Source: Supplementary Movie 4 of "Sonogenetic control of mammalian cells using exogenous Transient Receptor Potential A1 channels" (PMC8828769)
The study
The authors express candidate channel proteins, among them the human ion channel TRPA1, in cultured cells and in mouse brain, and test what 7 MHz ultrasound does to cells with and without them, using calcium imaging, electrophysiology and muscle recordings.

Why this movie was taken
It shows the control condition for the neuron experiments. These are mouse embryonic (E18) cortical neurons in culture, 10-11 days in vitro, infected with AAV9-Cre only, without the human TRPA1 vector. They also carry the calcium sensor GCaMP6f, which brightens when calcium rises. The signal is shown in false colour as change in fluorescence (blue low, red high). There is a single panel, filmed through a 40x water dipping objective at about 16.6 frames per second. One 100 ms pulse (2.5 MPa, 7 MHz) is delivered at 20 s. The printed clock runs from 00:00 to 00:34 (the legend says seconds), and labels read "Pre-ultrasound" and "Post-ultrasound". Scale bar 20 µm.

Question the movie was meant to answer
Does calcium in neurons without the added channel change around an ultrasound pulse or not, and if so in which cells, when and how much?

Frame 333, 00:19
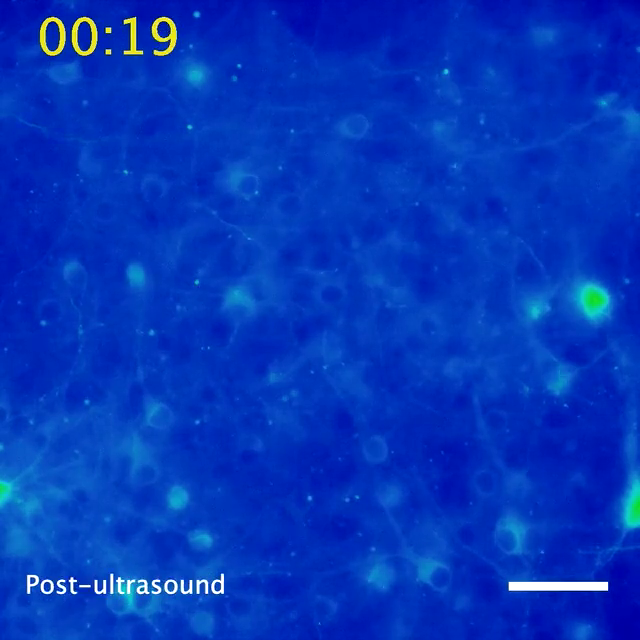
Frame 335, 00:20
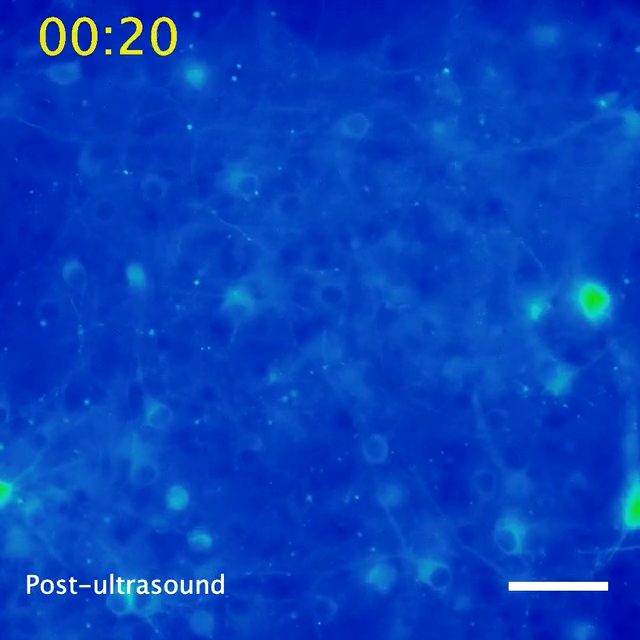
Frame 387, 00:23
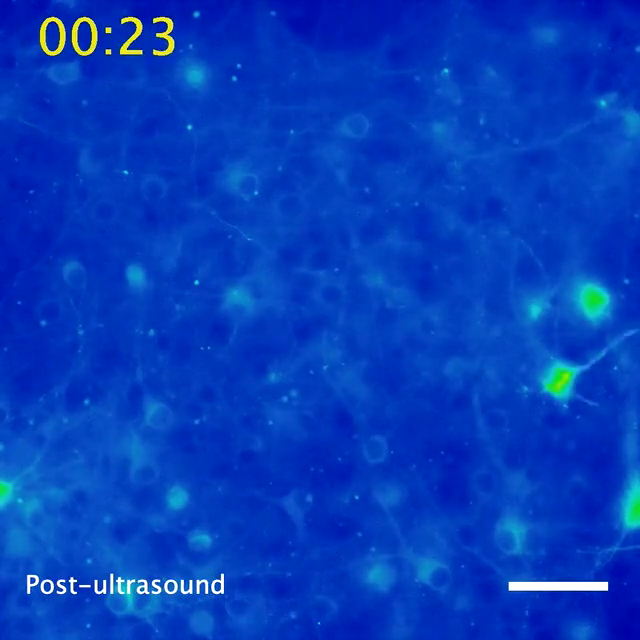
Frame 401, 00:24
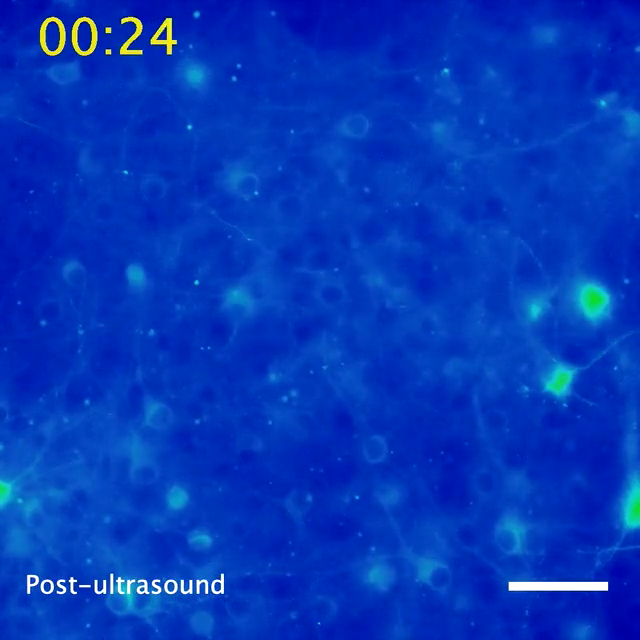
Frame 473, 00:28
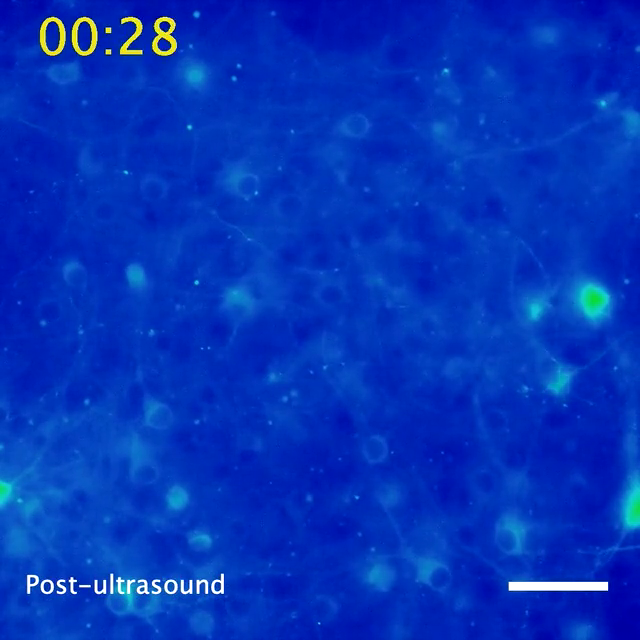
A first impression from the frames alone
One neuron without the added channel loads calcium in two large waves starting about 0.3 s after the pulse, almost alone. Seen: this soma and its processes brighten soon after the label changes, peak near 21.3 s, partly clear, and rise higher near 23.2 s, almost to their level in the pre-pulse burst. Nearly all other somata stay level. Before the pulse, the cell reached this level only as part of a multi-cell burst; its solo event at 18 s was small. A large, nearly private activation just after the pulse is therefore a change in its behaviour. Inference: a rare neuron may have native mechanosensitive or ultrasound-sensitive excitability, with the pulse tipping it into bouts of spiking that outlast the stimulus. Spontaneous firing is at least as likely, because the cell fired in the burst and at 18 s.

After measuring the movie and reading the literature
One ordinary neuron fires just after ultrasound
In a dish of mouse neurons without the added channel, one cell brightens twice just after a single ultrasound pulse, but the authors already picture what looks like this same cell as their control response, and it had lit up even more strongly seven seconds before the pulse.

What cannot be tested comes first: there is one pulse, no sham, no repeat and no second control field, so the cause of this event stays open.

The neuron does what the first reader described. Its calcium signal starts to climb 0.3 to 0.42 s after the pulse, rises in steps as expected for a train of spikes, peaks near 21.4 s, falls partway and peaks again near 23.2 s; its long process brightens with it. Quiet frames fluctuate by about 0.0005 on the colour index while the first wave rises by about 0.29. The picture does not move sideways. The whole field does change brightness at 4.1, 19.3 and 20.0 s, but these steps are about fifteen times smaller and cannot make two peaks in one cell.

In wave one, 1 of 9 cell bodies traced rises. In wave two, all four partners from the earlier burst rise slightly, two to four frames after this cell, so that wave sits in a weak network event. The cell was also active before: it burst at 12.4 s to a level above either later wave and fired alone at 18.2 s. Its onsets at 18.2, 20.4, 22.6 and 25.1 s are almost evenly spaced, so the first post-pulse onset could be the next beat of a rhythm that began earlier, though this was spotted afterwards. A random pre-pulse moment is followed by one of this cell's onsets within 8-12 frames 7-12% of the time, but several cells in the field fire on their own, which raises the odds of a coincidence somewhere. Sliding a sham pulse gives an equal or larger peak in 36% of cases for a 3 s window and 86% for 6 s, almost all from the one burst.

I judge the pulse and coincidence nearly even (about 50% and 45%). Cell type and mechanism are untested.

The source paper already reports the finding. Supplementary Fig. S7b shows, by eye, this same cell at 19 and 22 s as the example control response; the text reports that such responses are TRPA1-independent and abolished by TTX; about 17% of control cells count as active at this pressure. Another study describes native responses with a delay near 200 ms. What the figures viewed omit is that the example cell had burst just as strongly seven seconds before the pulse: a caution for counting responders with a fixed threshold, not a new phenomenon.

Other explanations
1. Spontaneous firing that happened to follow the pulse, about 45%. For: strong burst at 12.4-13.4 s, solo event at 18.2 s, near-regular 2.2-2.4 s spacing spanning the pulse, another cell's private event at 5.6 s, and 4 of 4 partners joining wave 2. A 0.25 threshold with a 6 s baseline on the displayed index is passed by 46% of sham starts for a 50-frame window and 95% for 100 frames. Against: before the pulse this cell's lone event was about 16 times smaller than wave 1, and the spacing was noticed afterwards and rests on one pre-pulse interval.
2. Focus shift, lamp step, codec or display artefact, about 3%. A field-wide step occurs at frames 334-335, but it is about fifteen times smaller than wave 1, precedes it, and does not form two peaks in one cell and its process.
3. Network drive from cells outside the field, overlapping with the pulse and spontaneous readings. Plausible for wave 2; no partner is seen for wave 1.
4. A rare cell type with special native mechanosensitivity, about 5%, included in the pulse-triggered share. Untested: nothing in the movie identifies a type.

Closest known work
Nearest: PMC8828769 (source, opened). What looks like the same cell is in Fig. S7b, and the same phenomenon is reported across 481 control neurons. Left as new: only this cell's time course and its earlier burst.
PMC8789820 (opened at passages): mouse cortical neurons without added channels respond to focused ultrasound after about 200 ms through native mechanosensitive channels amplified into burst firing, without needing synaptic transmission. Differs: continuous-wave focused ultrasound, 500 ms, other frequency; responses larger than spontaneous events; TTX only partly reduces them.
PMC5567348 (opened at passages): electrical stimulation of cortical cultures triggers the network's own spontaneous patterns through highly active leader sites. Same idea of a stimulus tipping already active elements; differs in stimulus and electrode readout.
PMC11648612 and PMC3704672 (search summaries only, not opened): TRPC6 in native ultrasound responses; leader neurons driving spontaneous and evoked bursts.

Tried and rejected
- First regions were set about 40 px too low because of the tile caption offset; those traces showed only background and were discarded, then corrected from the activity map.
- Lateral drift: none measurable.
- A field-wide brightness or focus step as the cause of the waves: rejected on size, timing and place.
- Fig. S7c as this cell's trace: rejected, it lacks the 12-13 s burst.
- Sham-start test: cannot separate the readings, since index is non-linear, starts overlap and one burst dominates; where it speaks, it speaks against a special response.
- Private double waves in Movies 3 and 5: those fields are dominated by the evoked response and carry the channel, so they do not test it. A few Movie 3 probe points lay on background and were ignored.
- Movie 1: the quadrant trace sits at the bottom of the colour scale, so it finds nothing and does not count.

